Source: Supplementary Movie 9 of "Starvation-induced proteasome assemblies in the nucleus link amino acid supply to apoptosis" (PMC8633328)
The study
The authors deprive cultured mammalian cells of nutrients, image proteasome subunits in the nucleus, and test how nuclear proteasome foci behave and what controls them.

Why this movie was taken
It is a comparison sample in a fluorescence recovery after photobleaching (FRAP) series that also includes a proteasome subunit and the DNA damage protein 53BP1. A human colon carcinoma HCT116 cell transiently expresses GFP-tagged human histone H2A (green), which reports chromatin; the chosen target is an H2A-rich chromatin domain. These cells were used directly, with no starvation or irradiation described. Single-panel laser scanning confocal, 488 nm laser, 60x objective. The methods give 10 pre-bleach frames, then full-power scanning of a small region for 10 s. The printed clock runs from 00:00 to 02:28, labelled 's' but most likely minutes:seconds (about 1.5 s per frame). No scale bar. The white arrow is not explained; it presumably marks the bleached region.

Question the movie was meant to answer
After a small GFP-H2A region is bleached, does its fluorescence change over the recording, and if so how much and how fast?

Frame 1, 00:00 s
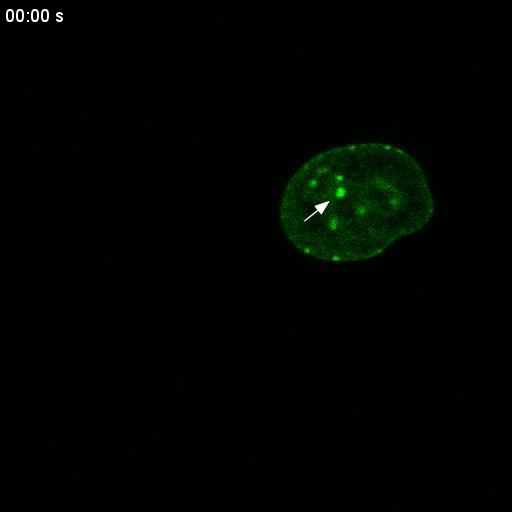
This HCT116 cell is in interphase, with its genome spread through an intact nucleus and no condensed chromosomes, and the GFP-tagged H2A reports where chromatin is dense. H2A pairs with H2B, and two such dimers flank an H3-H4 tetramer to make the nucleosome core that DNA wraps around. From work in other cells, most incorporated H2A stays bound for many minutes to hours, leaving mainly when transcription, replication or remodelling opens the nucleosome, while a small unbound pool diffuses within seconds.

The chromatin is unevenly packed: H2A-GFP is dim through most of the nucleoplasm and concentrated in several compact interior foci, along a thin peripheral rim and in small clumps on that rim. These are probably heterochromatin, the rim being chromatin held against the lamina; some interior foci may border nucleoli, though nothing here marks nucleoli. Because the tagged histone is transiently expressed, some diffuse signal could be unincorporated protein.

The domain beside the arrow is the brightest in the nucleus, so it still appears unbleached. Bleaching will destroy its fluorescence without removing the histones, so any return must come from unbleached H2A-GFP entering. Rapid return would indicate a mobile pool; a persistent dark spot would indicate stably bound histone.

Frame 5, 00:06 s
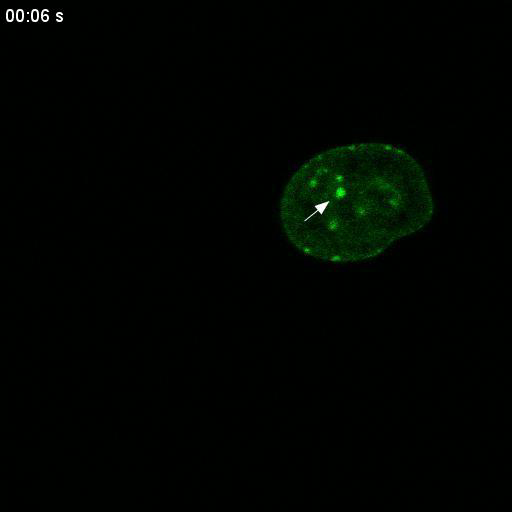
The chromatin holds its arrangement over these six seconds, and the target domain has not yet been bleached. The H2A-rich domain beside the arrow stays the brightest in the nucleus, and it keeps its place relative to its smaller neighbour, the other interior foci and the clumps on the nuclear rim. The slight softening of some weaker foci is no larger than the flicker between scans, so it is not evidence that histone is leaving them.

This steadiness fits compact chromatin, which in other interphase cells jiggles locally but is kept from travelling far by the continuity of the DNA and its attachments. It does not show that individual H2A molecules are immobile: a domain exchanging histones at equal rates in and out would look just as constant. Bleaching is what can separate those two cases, and this stretch provides the baseline for judging any recovery.

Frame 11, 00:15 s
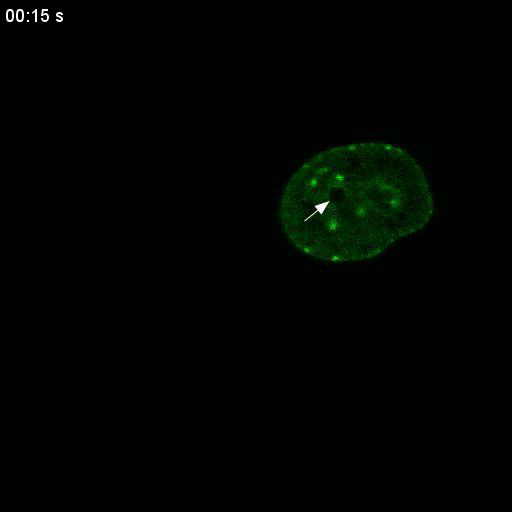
Full-power laser light has now destroyed the GFP fluorescence of the target domain, which stayed brightest through 00:13 and is a dark spot at 00:15. The domain is probably still there, its nucleosomes carrying H2A whose GFP no longer emits. The small neighbouring focus and the other chromatin keep their signal and positions, so this is local bleaching, not chromatin dispersal or general loss of H2A.

The spot is darker than ordinary nucleoplasm and has a fairly sharp edge. A large freely diffusing pool would spread the loss widely and begin refilling the spot within a second or so, so most of the nearby diffuse signal is probably H2A bound in looser chromatin, with little unincorporated protein.

The clock advances only about 1.5 s across the stated 10 s bleach, so it probably omits that time. Very fast exchange could occur unseen, but the spot remains dark, and this sets the starting point for recovery.

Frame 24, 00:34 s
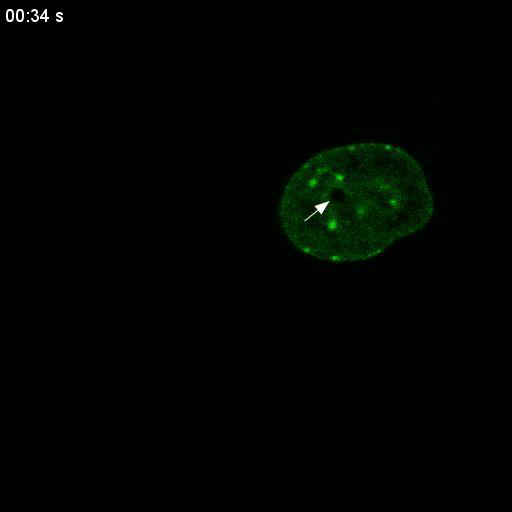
The target domain is not regaining H2A-GFP: about 19 s after the bleach it is still a dark spot, at only about 3% of its original signal and below even the surrounding nucleoplasm, with no steady brightening. Its H2A is therefore exchanging too slowly to see on this timescale, as expected for histone locked into nucleosomes, where DNA contacts must loosen before an H2A-H2B dimer can leave.

The edge of the spot also stays fairly sharp and does not close inward, so bleached and unbleached chromatin are not mixing visibly. The small focus next to the spot holds its brightness and the other foci and rim clumps keep their places, which argues that the nucleus has not simply moved sideways. The focus beside the arrow's tail is about a quarter brighter than before the bleach, probably because it is moving slightly into the focal plane; gain of H2A there cannot be told apart from this by signal alone.

One caution: a 10 s bleach could itself have exhausted a mobile pool. The nucleus outside the spot shows no dimming across the bleach, however, so any such pool was probably small. Light damage slowing exchange cannot be excluded.

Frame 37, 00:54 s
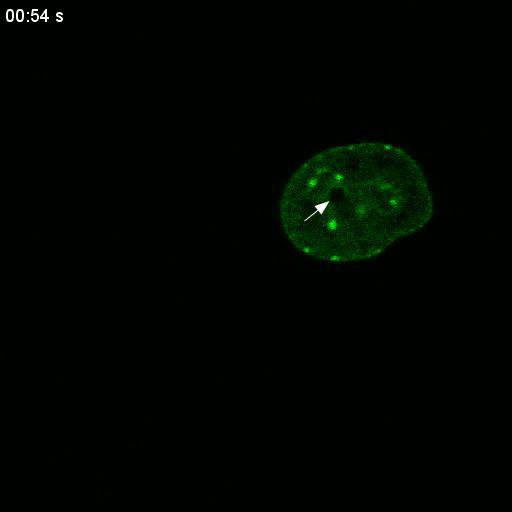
About 39 s after the bleach, the target domain still has not exchanged its bleached H2A for fluorescent H2A. It remains darker than the surrounding nucleoplasm, with no steady filling from its edge or centre. If a large share of its H2A were replaced with a half-time of around ten or twenty seconds, the spot would be clearly brighter by now, so most of this histone is probably held for longer than that.

Compactness alone need not explain this. In other cells, heterochromatin proteins such as HP1 enter and leave dense chromatin within seconds to about a minute (PMC2701926). The likelier limit is that few nucleosomes release a dimer and open a place for an incoming one. The lasting darkness also argues against much GFP having only blinked off reversibly.

The other foci and rim clumps hold their positions, but not all hold their brightness. The small focus next to the spot is steady, while the focus beside the arrow's tail and the one toward the indented side of the nucleus go on brightening slowly. A slight axial drift is the likeliest cause, since the chromatin as a whole is not rearranging.

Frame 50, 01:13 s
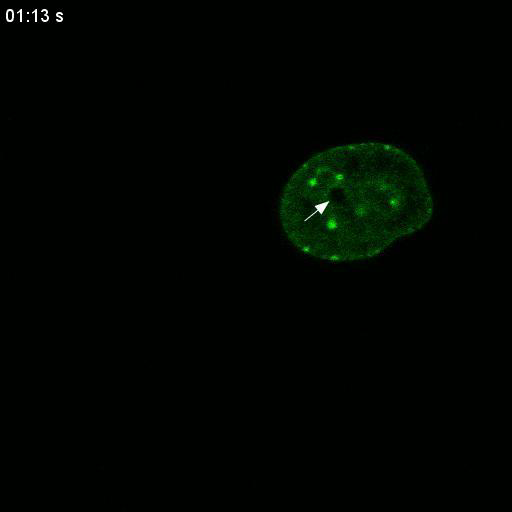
About 58 s after the bleach, the target domain has still taken up no visible fluorescent H2A, staying darker than the nucleoplasm around it. This domain was the brightest in the nucleus, so replacing only a modest fraction of its H2A would have lifted it to the level of its surroundings. Not reaching even that suggests that most of its nucleosomes have kept their original H2A-H2B dimers, and that any mobile fraction here is small.

The unbleached chromatin acts as an internal control, and it has not faded: the nucleoplasm is slightly brighter than before the bleach, and several foci are about 30 to 50% brighter. Fading from repeated scanning is therefore not hiding a recovery. The central focus is about a tenth dimmer over the same period. Foci changing in opposite directions, while staying in place, fit a slow tilt or axial drift of the nucleus better than histone moving between them.

At 01:13 the chromatin between the two foci beyond the spot looks more like a thin arc around a darker area. This could be heterochromatin bordering a nucleolus, but the arc varies from scan to scan, and a small focus shift could explain its sharper look, so it is not evidence of remodelling.

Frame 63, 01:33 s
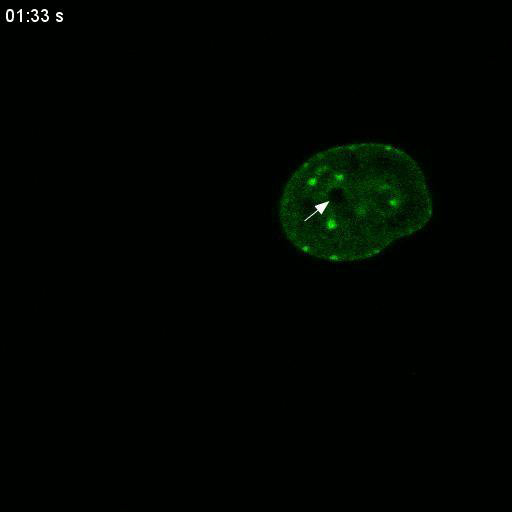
The target domain is still holding its bleached H2A: about 78 s after the bleach it remains darker than the surrounding nucleoplasm, with no trend toward filling. If all its H2A exchanged with a half-time of ten minutes, about 9% of the lost signal would be back by now; no more than about 1% is, so most of this histone probably stays bound for tens of minutes or longer.

The spot also keeps its size and its place among the neighbouring foci, so the bleached chromatin is not visibly drifting or mixing with the unbleached chromatin beside it. That fits chromatin fibres that only jiggle locally, with H2A travelling with the DNA it is bound to. A bleached domain cannot report its own compaction, however, so local damage by the laser remains untested.

The arc around the darker area, between the two foci beyond the spot, recurs throughout this interval in the same place. It is therefore probably a stable chromatin border, perhaps around a nucleolus, with only its sharpness varying.

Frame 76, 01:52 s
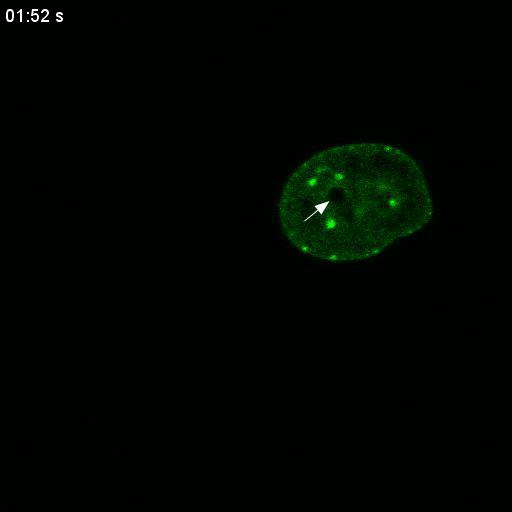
The target domain is still keeping its bleached H2A: about 97 s after the bleach it remains darker than the nucleoplasm around it, with no lasting gain of H2A-GFP. New synthesis could add little in this time, because GFP itself usually needs many minutes to become fluorescent. Any return would have to come from histone already in the nucleus, and nearly all of that H2A appears to be held in nucleosomes elsewhere.

No dim halo spreads around the spot, so the chromatin at its border is not visibly trading fluorescent H2A for bleached H2A. Farther away the foci keep diverging. The focus beside the arrow's tail brightens again in this interval, and the one toward the indented side has become brighter and more compact. The central focus is now about a fifth dimmer than at the start and more spread out, and a clump on the rim has faded gradually. One focus sharpening while another blurs is what a slowly tilting or drifting nucleus would produce; local compaction and loosening is possible but less likely.

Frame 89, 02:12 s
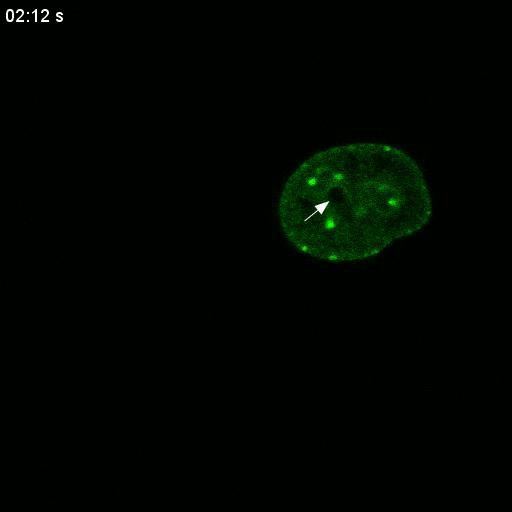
The target domain still shows no H2A exchange: about 117 s after the bleach it remains darker than the nucleoplasm around it, with no lasting gain of H2A-GFP. The nucleoplasm is about a sixth as bright as the domain was before bleaching, and the spot sits far below that, having regained less than about 2% of the signal it lost. For a single exchanging pool, and if the display is linear, that puts the half-time at an hour or more, in line with other cells: only subtle GFP-H2A recovery in 20 min (PMC3863819) and about 37% of H2B in 90 min (PMC3049323).

The unbleached foci keep their places. The small focus next to the spot and the arc beside it are steady apart from scan noise, while the focus beside the arrow's tail has levelled off and the central focus has faded to about three quarters of its starting brightness, probably through slow focus drift rather than histone loss.

Slow turnover fits H2A held in nucleosomes, but the bleach alone does not identify what holds it: aggregated excess tagged histone or laser-induced crosslinking could also keep the spot dark. Against the first, GFP-H2A recovery in other cells did not depend on expression level (PMC3863819).

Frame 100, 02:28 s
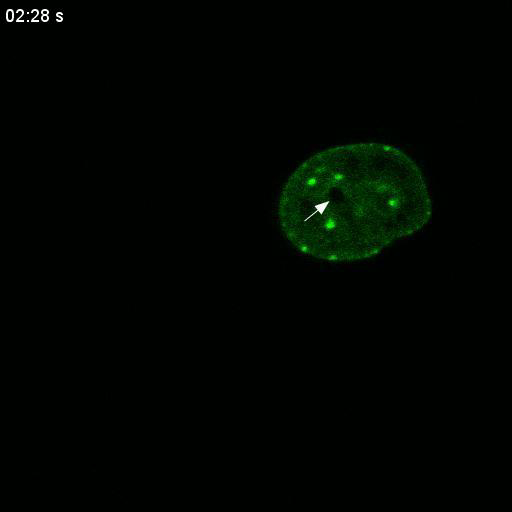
The target domain ends the recording without visible H2A exchange: about 133 s after the bleach, it is still darker than the nucleoplasm around it. It has regained less than about 2% of the lost signal, so this movie gives only a lower limit on the half-time, about an hour for a single pool, and cannot say whether the histone would eventually be replaced. A small mobile fraction could still be hidden in the scan noise or have been bleached during the 10 s exposure.

The bleached spot and its neighbours have shifted together by about a tenth of the spot's width, so the bleached histone has stayed with its chromatin while the nucleus drifted slightly. The foci keep their relative places, but three are now about 50 to 75% brighter than at the start and the central one about a quarter dimmer, most likely from slow axial drift. The simplest reading is H2A stably bound in nucleosomes, although aggregation or laser crosslinking remains possible. As a comparison sample, this domain shows how a nearly immobile nuclear protein behaves; a protein that refills its focus within seconds would be clearly different.

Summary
The GFP-H2A shows how firmly histone is held in chromatin in this interphase nucleus. H2A pairs with H2B in nucleosomes, and from other work most incorporated H2A leaves only when transcription, replication or remodelling opens them. From 00:00 to 00:13 H2A-GFP is concentrated in interior foci, in the rim and in rim clumps, probably heterochromatin, and the target domain is brightest. At 00:15 the laser has destroyed its fluorescence, leaving a spot at about 3% of the original signal and darker than the nucleoplasm, while the rest of the nucleus does not dim. Fluorescent H2A could return only by exchanging into this chromatin or by chromatin moving, and neither visibly happens: the spot stays dark and keeps its size and edge at 01:13, 01:52 and 02:28. Most H2A there probably stays in its original nucleosomes. The nuclear outline and the arrangement of foci persist with slight displacement, and the spot moves with its neighbours. The brightness of the unbleached foci does change: several brighten steadily and one central focus fades, most likely because the nucleus drifts slowly through the focal plane.

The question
Fluorescence falls sharply at 00:15, then shows no appreciable recovery through 02:28, about 133 s. Less than about 2% of the lost signal returns, although the nucleoplasm outside the spot brightens by about 15%. For a single exchanging pool, and if the display is linear, the half-time is about an hour or more; the movie gives this lower limit, not a rate. That agrees with HeLa cells, where H2B-GFP recovered about 37% in 90 min (PMC3049323), and with another study in which GFP-H2A recovered only subtly in 20 min (PMC3863819). In the companion movies, a starvation-induced proteasome focus regains nearly half of its lost signal within about 30 s and a 53BP1 focus about a tenth by the end, so the same kind of recording does reveal exchange when it occurs. The key comparison is 00:00 with 00:15, then 01:13, 01:52 and 02:28. A small mobile fraction, or one exhausted during the 10 s bleach, could be missed, and this is one domain in one cell.

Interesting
First, the bleached area is slightly wider than the original domain and offset toward the arrow, so it includes some ordinary nucleoplasm, which also fails to refill. Diffuse H2A may therefore be mostly chromatin-bound too. I am fairly confident; bleaching diffuse regions alone, with free GFP as a mobile control, would test it.

Second, the unbleached foci diverge throughout the movie: by the end three are about 50 to 75% brighter, including the one beside the arrow's tail, and the one toward the indented side also becomes more compact, while a central focus fades by about a quarter and spreads out. Slow axial drift or nuclear rotation is likeliest; local compaction and loosening is possible but weakly supported. Fast z-stacks with a second DNA label would separate these.

Third, an arc joins two foci around a darker area and is distinct at 01:13. It may be heterochromatin bordering a nucleolus, but confidence is low because it varies between scans. A nucleolar marker such as fibrillarin, with H3K9me3 staining, would test it.

